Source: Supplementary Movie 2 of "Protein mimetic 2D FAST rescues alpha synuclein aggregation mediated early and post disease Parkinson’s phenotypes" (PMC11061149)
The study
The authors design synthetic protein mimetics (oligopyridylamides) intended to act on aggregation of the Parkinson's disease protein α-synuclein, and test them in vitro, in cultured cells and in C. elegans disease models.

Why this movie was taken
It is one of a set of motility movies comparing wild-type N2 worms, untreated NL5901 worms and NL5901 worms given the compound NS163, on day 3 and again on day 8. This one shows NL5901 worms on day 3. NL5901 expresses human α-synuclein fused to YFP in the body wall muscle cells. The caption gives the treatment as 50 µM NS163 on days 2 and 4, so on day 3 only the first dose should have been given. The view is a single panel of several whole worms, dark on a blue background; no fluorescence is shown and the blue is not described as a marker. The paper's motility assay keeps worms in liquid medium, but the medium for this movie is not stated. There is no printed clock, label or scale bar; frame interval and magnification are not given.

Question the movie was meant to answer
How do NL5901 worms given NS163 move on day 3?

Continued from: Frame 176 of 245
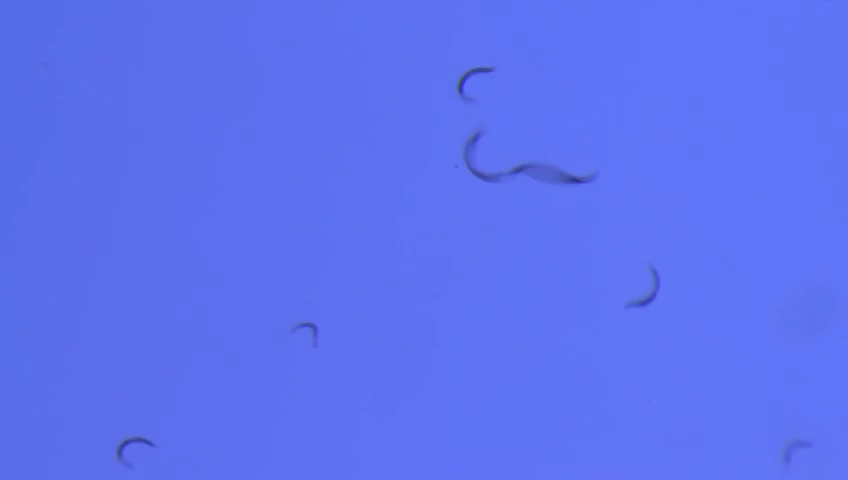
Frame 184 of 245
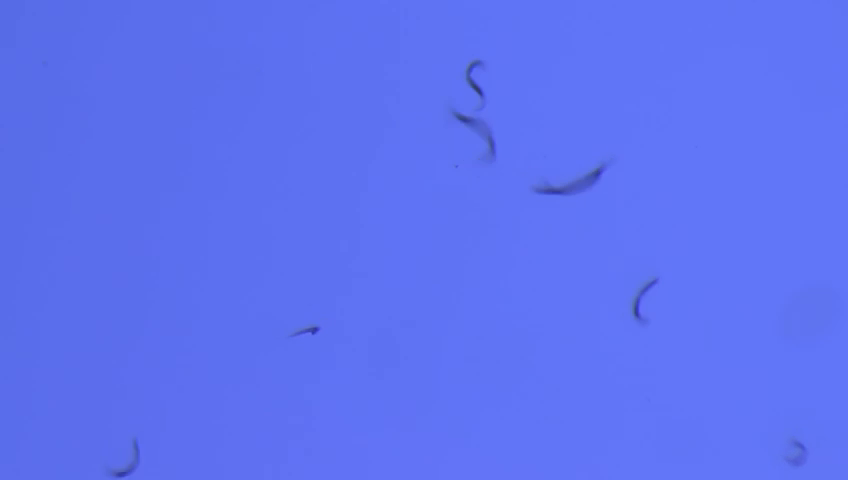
The upper worm's muscles hold one side contracted again: a C closes into a ring, stays shut for about five frames, then opens into an S within a frame or two. This third coil in quick succession strengthens the idea that it coils in bouts. Its release is still fast, so the muscles are not locked; repeated turning or intermittently faulty alternation both remain possible.

The large worms separate. The one that apparently just coiled makes a U, an arch with tightly hooked ends, then another U about six frames after the first, so full-depth alternation returns after its coil too. Its neighbour regains its C, and then its opposite arch, in four to five frames. The leftmost and smaller right-hand worms still hold five.

The small left-hand worm bends both ways, then shortens to a thick-ended line, probably rolling edge-on again. The lowest right-hand worm curls into a small ring, perhaps exaggerated by tilt. Motor output remains strong, but no NS163 effect can be inferred.

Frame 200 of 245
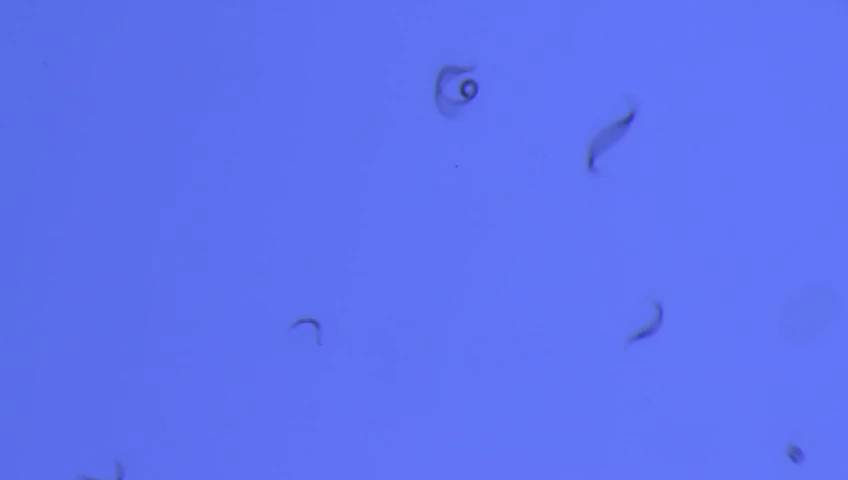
The upper worm's motor circuit makes another turn-like cycle. A C closes into a near-ring, opens within about three frames into a stretched wave, then closes again into the tightest coil in this bout, shut from about frame 197. The body wall muscles thus keep recruiting strong one-sided contraction, and the fast release between coils argues against locked muscle. The five-frame large worm now overlaps it yet holds its pace, so contact still seems not to set the rhythm.

The other large worm first shrinks to a dark, narrow hairpin little over half its full length, then looks straight and sharp for about three frames. It has probably rolled and bent edge-on, so this is poor evidence of a pause in motor drive. It then makes a deep C in the viewing plane and repeats that C five frames later.

The small left-hand worm lengthens from a short, thick-ended line into a straight one, also as expected of a worm unbending edge-on, so a real pause is not shown. It then makes shallow S's, a U and an opposite arch. The leftmost worm holds five frames while leaving the field. Coils remain reversible, but NS163's role is untested here.

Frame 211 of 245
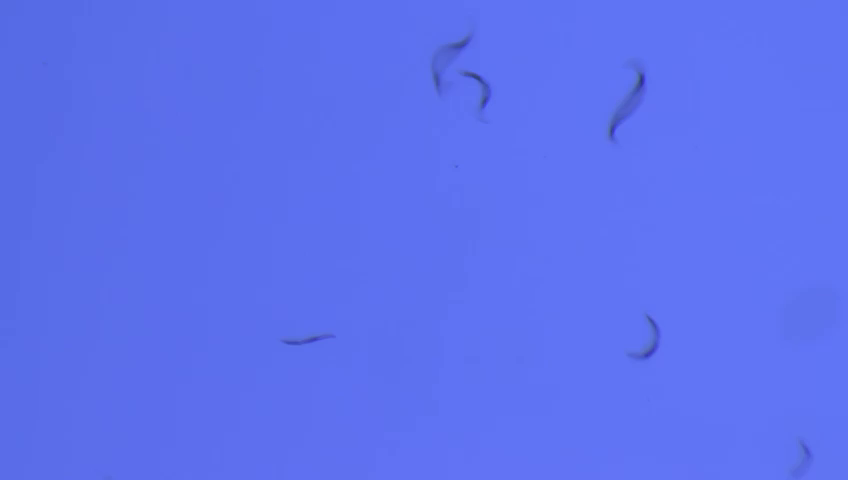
The upper worm's muscles hold the coil that closed near frame 197 until about frame 206, roughly ten frames, then let go within about two as the body opens into a curve, hooks and settles into an open arch. Even maximal one-sided contraction therefore ends quickly, although turning and faulty alternation both remain possible. The large worm overlapping it regains its C every five frames throughout, so neither contact nor a coiled neighbour disturbs its rhythm.

The other large worm's circuit now also runs at five frames, faster than the six to seven counted before, and its strokes carry it forward by about half a body length. The two large worms bend alike despite being well apart, which probably reflects matching paces rather than coupling.

The smaller right-hand worm takes about six frames, steady but a little slower than before, and the small left-hand worm about seven. The lowest right-hand worm unfolds from a blob into a short arc, so it was probably tilted rather than coiled. No worm is visibly exhausted, but NS163's role remains untested here.

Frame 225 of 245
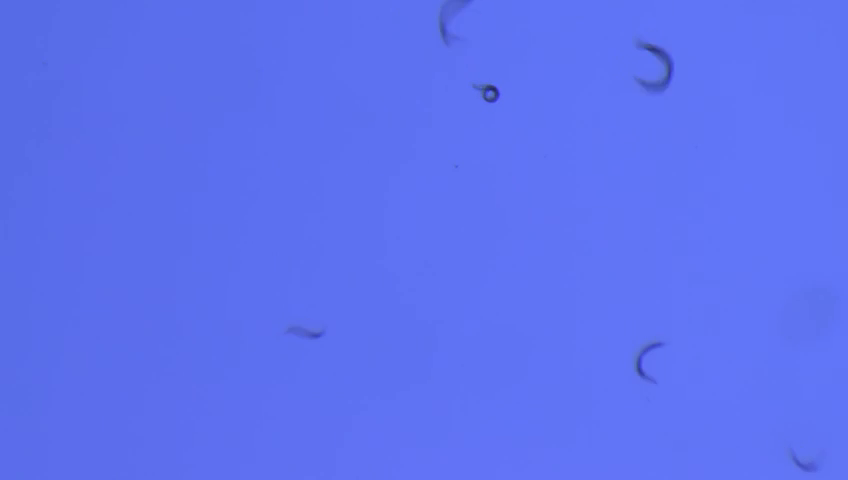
The upper worm's motor circuit manages one stroke before holding its muscles contracted on one side again. Its arch reverses into an opposite hook, then closes into a ring by about frame 215 that is still shut ten frames later and tightens late on, about as long as its previous coil. One end now projects, but the ring has not opened, so release is not yet shown. Two such long holds in succession keep both explanations open: repeated turning, or lapses in alternation.

The large worm beside it keeps repeating its C every five frames as it swims out of view. The other large worm also takes five, then about six or seven, so they go from bending alike to bending oppositely, which supports matching paces rather than coupling. The smaller right-hand worm stays between five and six frames. The small left-hand worm shrinks from a straight line to a dark spot and lengthens again, so it has rolled and is bending edge-on. The lowest right-hand worm stays curled for several frames, then extends and bends, so its muscles release. None of this isolates an effect of NS163.

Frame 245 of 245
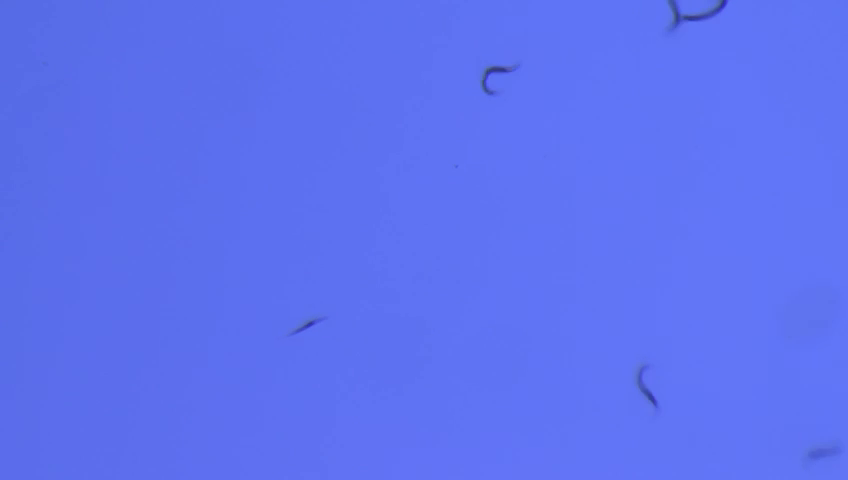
The upper worm's muscles release the long coil within about two to three frames of my last note, so even that hold, about twelve frames in all, was reversible. The ring opens into a hook, passes through a stretched S, then bends into an open C one way and a deep C the other. Alternation returns at this worm's slow pace of nine to ten frames, and no bend closes fully again by the end; the repeated coils could still be turns or intermittent lapses in alternation.

The remaining large worm reverses deep C's until it overlaps another worm at the field edge, where its apparent ring may be two bodies. The smaller right-hand worm now repeats its C every six to seven frames. This ends a gradual slowing of nearly a fifth since about frame 110, which could be mild tiring or ordinary variation. The small left-hand worm keeps making shallow bends, and the lowest right-hand worm curls and reopens.

Over the whole movie, these day-3 worms swim persistently, with reversible coils and no visible paralysis. Whether NS163 contributes requires the untreated and wild-type movies.

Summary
Motor neurons contract the body wall muscles on one side and relax the other, and the elastic body helps restore its shape, so the worms swim by alternating C-shaped bends. From frame 1 to 245 these NL5901 worms kept bending. The recording appears to skip one step in every six, so the five-frame cycle of most worms lasts about six steps: roughly 5.5 to 7.5 steps in most, and about 7.8 in the central (later upper) worm, which slowed to about 11 after frame 100. Intermediate S shapes (frames 31, 52) suggest that bends travel along the body. Strokes moved several worms, and by frame 245 some had left the field. Five worms coiled and reopened: the large left-hand worm by frame 11 and again, as the lower of the upper-middle pair, near 125–131; the smaller right-hand worm at about 50–63; the small left-hand worm at about 80–92; the upper worm repeatedly after 150; and the larger right-hand worm near 170. The longest coils lasted about twelve frames (80–92 and 215–226), then released. The larger right-hand worm looked straight near frames 92–99 and 187–189, but its apparent length changed sharply, so it was probably bending edge-on and no pause is established. The muscles therefore kept producing and releasing strong contraction despite α-synuclein, which is not visible here.

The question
NS163-treated NL5901 worms swim actively on day 3, with repeated deep bends to both sides, changes of place and occasional reversible coils. No worm is paralysed; one slows slightly late on. Frames 11–52 show the basic strokes, 120–150 a coil followed by normal strokes, and 225–245 continued bending after a long coil. Beside the companion day-3 movies, the treated worms are the most active: per ordinary step the body sweeps about 7% of its own length, against about 3% in untreated NL5901 worms, which bend irregularly or hold nearly still, and about 4% in wild-type N2. This fits better movement with NS163 but does not prove it. Each condition is one short movie, the treated worms look clearly smaller (if magnification is equal), they even exceed wild type, and frame rates are not given, so cycles cannot become bends per minute. Replicated counts in size-matched worms are needed.

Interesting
First, the upper worm coiled repeatedly between frames 150 and 226 and always reopened. These could be turning bouts or intermittent lapses in alternation. Looped postures also appear in the untreated and wild-type day-3 movies, and swimming wild-type worms curl, more so with age (PMC4102393), so coiling alone is not a sign of disease or drug. I am confident of the coils, not their cause. Blind scoring of coils across N2 and treated and untreated NL5901 worms, with calcium imaging of opposing muscles, would test this.

Second, neighbours kept different paces even while overlapping (frames 81–99), and when close together around 100–135 (about six steps against ten or eleven), which suggests rhythms set within each worm. I am moderately confident, given few frames per stroke. Faster filming of single worms and pairs, with body size and age recorded, would test it.

Third, the central worm's cycle lengthened by about 40% after its overlap with the large worm, before its run of coils began, while the leftmost worm's pace stayed steady. Slowing and coiling may share a cause, such as weakening alternation, but one animal cannot show this, and its identity through the overlap rests on its size and position. Confidence is low to moderate. Following many single worms for longer, with motor neuron and muscle calcium imaging, would test whether slowing predicts coiling.

